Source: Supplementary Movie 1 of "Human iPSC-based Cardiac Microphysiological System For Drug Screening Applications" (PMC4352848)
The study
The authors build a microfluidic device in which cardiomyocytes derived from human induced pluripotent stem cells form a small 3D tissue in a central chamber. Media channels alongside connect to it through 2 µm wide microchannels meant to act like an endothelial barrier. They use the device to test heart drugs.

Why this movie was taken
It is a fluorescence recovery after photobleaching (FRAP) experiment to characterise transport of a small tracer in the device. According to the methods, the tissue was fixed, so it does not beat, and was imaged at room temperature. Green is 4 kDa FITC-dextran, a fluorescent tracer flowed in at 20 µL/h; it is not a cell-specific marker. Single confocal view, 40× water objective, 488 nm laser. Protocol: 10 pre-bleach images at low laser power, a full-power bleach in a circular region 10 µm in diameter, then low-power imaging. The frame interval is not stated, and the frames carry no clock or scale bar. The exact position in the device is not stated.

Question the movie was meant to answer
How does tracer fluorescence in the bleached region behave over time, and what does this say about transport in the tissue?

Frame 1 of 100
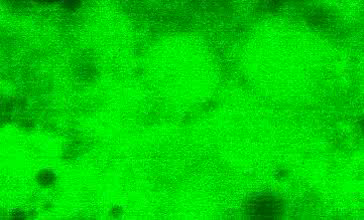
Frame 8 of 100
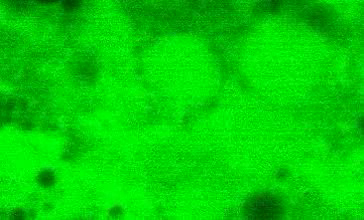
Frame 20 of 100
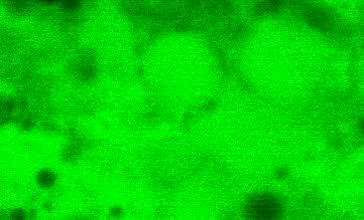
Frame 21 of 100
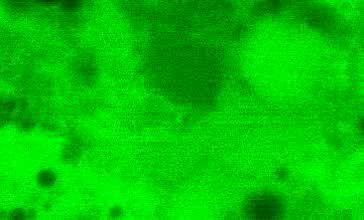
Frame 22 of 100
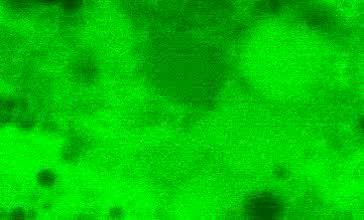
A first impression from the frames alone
Tracer contrast looks inverted: rounded bodies are bright, their borders are dim, and no bright clefts outline cells. Frames: the two smooth rounded bodies are among the brightest areas, while narrow bands around and between them are dim throughout. Knowledge: dextran of this size normally stays outside intact cells, where it would light up intercellular clefts and leave cell bodies dark. Inference: fixation has probably let tracer into cells or nuclei, so much of the imaged transport may be intracellular. That would limit how far it represents drug transport in living tissue. The alternative is that the bodies are rounded fluid-filled voids.

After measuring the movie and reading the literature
Heart-chip dye test probed one enclosed body
In the single filmed dye-bleaching test of a miniature heart tissue on a chip, the bleached spot nearly coincides with one bright, nucleus-sized body that already contained the dye, so the filmed recovery probably reflects slow leakage into that body more than movement between cells.

What cannot be tested comes first. There is no DNA stain, membrane stain, live tissue, depth series or bleach between bodies, and this is one movie with one bleach. What the bodies are, and whether fixation let the tracer in, are therefore inferences.

The first reader saw that the picture looks inside-out: rounded bodies bright, borders dim. This largely holds for both bodies. A (later bleached) and B (not) sit near level 237 against about 180-193 just outside, with no network of bright clefts. But the rims are broken, other areas are as bright, and the display compresses its bright end.

Brightness cannot tell a tracer-filled nucleus from a fluid-filled hole, but the bleach helps. A refilled evenly and its edge stayed put, unlike free spreading in the plane. Refilling from above or below could flatten it too, and the bleach circle nearly equals A, so this is suggestive only.

B is the better test. In the first frame after bleaching, pixels of B's brightness and distance had lost 8%; B had lost 1%. B then darkened to 4.4% below baseline while its surroundings recovered. It ended at 0.988, while eight of eight other named areas were back at 0.995 or above. Keyframes exclude a video-coding delay. Open voids and stray bleaching light do not predict this.

Results against the reading: late darkening is not unique to B, since 10 of 142 blocks elsewhere darken by at least 0.02, and tissue on B's far side darkens slightly late. The barrier could be the border of B's cell rather than B's outline. Fitted exchange times differ twofold between A and B. Interiors lack nucleolar shadows, and one study of larger dextrans found nuclei dimmer than outside.

On balance, slow exchange between these two bodies and their surroundings is likely, and nuclei of fixed cells are the likeliest identity, from size, shape and resemblance to Fig. 2b. Vacuoles, blebs or rounded cells remain possible.

The paper shows this field in Fig. 1d, with a curve that matches A. It reads the recovery as verifying diffusion from media channels to tissue, 2.5 s, and does not discuss where the tracer sits. The movie suggests the time partly or mainly describes one body's boundary, so it does not directly test the 2 um barrier. It does not show that the device fails.

Envelope-limited recovery is known; PMC3158749 is nearest. Only its recognition in this experiment appears new.

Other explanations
1. Open fluid voids, ~5%: hard to reconcile with B's shielding and A's fixed edge.
2. Sealed voids, ~1%: A refills to ~0.96 and B takes up bleached tracer.
3. Membrane-bounded vacuoles, fixation blebs or rounded cells, ~20%: fit smooth texture and slow exchange as well as nuclei do; only stains separate them.
4. A barrier at the border of B's cell, not at B itself, ~10%: small late darkening around B's far side allows it; on the near side the step lies at B's edge and rim.
5. Optical cone or scattered bleaching light, <5%: should hit B as well and would not darken B later.
6. Refill of A from above and below: may flatten A's interior; not tested without z; does not explain B. The bleach circle nearly equals A (median edge difference 1 px), so A's edge alone is weak evidence.
7. Display compression or codec: could understate B's changes, but brightness-matched and keyframe comparisons hold.
8. Uneven halo: dimming is stronger below and right of A, so the matched pixels are from the strong sector. Other areas 76-98 px away still read 0.907-0.959 at frame 21, all below B's 0.990.

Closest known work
Nearest: PMC3158749 (passages opened): live-cell EYFP FRAP with the nuclear envelope as a permeable membrane and brightness read as accessible volume. Same physics; protein in live cultured cells, not dextran in fixed tissue.
PMC5388937 (passages): review; bleaching a nucleus gives recovery plus loss in surroundings. Same principle, no tissue chip.
PMC11020410 (passages): 10-40 kDa FITC-dextran crossing nuclear envelopes in digitonin-treated cells. Its nuclei stay dimmer than outside, the opposite of the contrast here, which counts mildly against the nuclear reading (larger dextrans, unfixed nuclei).
PMC2694274 (passages): injected nuclear dextrans and FRAP; not envelope exchange.
PMC7997923 (passages): tissue FRAP including 4 kDa dextran; warns about processed tissue, not this problem in passages read.
Left as new: only the recognition that this chip's FRAP spot coincides with one slowly exchanging body.

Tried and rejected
Drift, clipping, frame copying and codec lag tested and rejected as causes. Late darkening as a unique mark of B: rejected, since 10 of 142 other blocks reach 0.02. Nucleolar texture: inconclusive, leaning against nuclei. Two-compartment fits: not used for permeability because A and B disagree and A fits poorly. Outline correlation: weak, not used. Literature searches found no test of small-dextran entry into aldehyde-fixed nuclei.

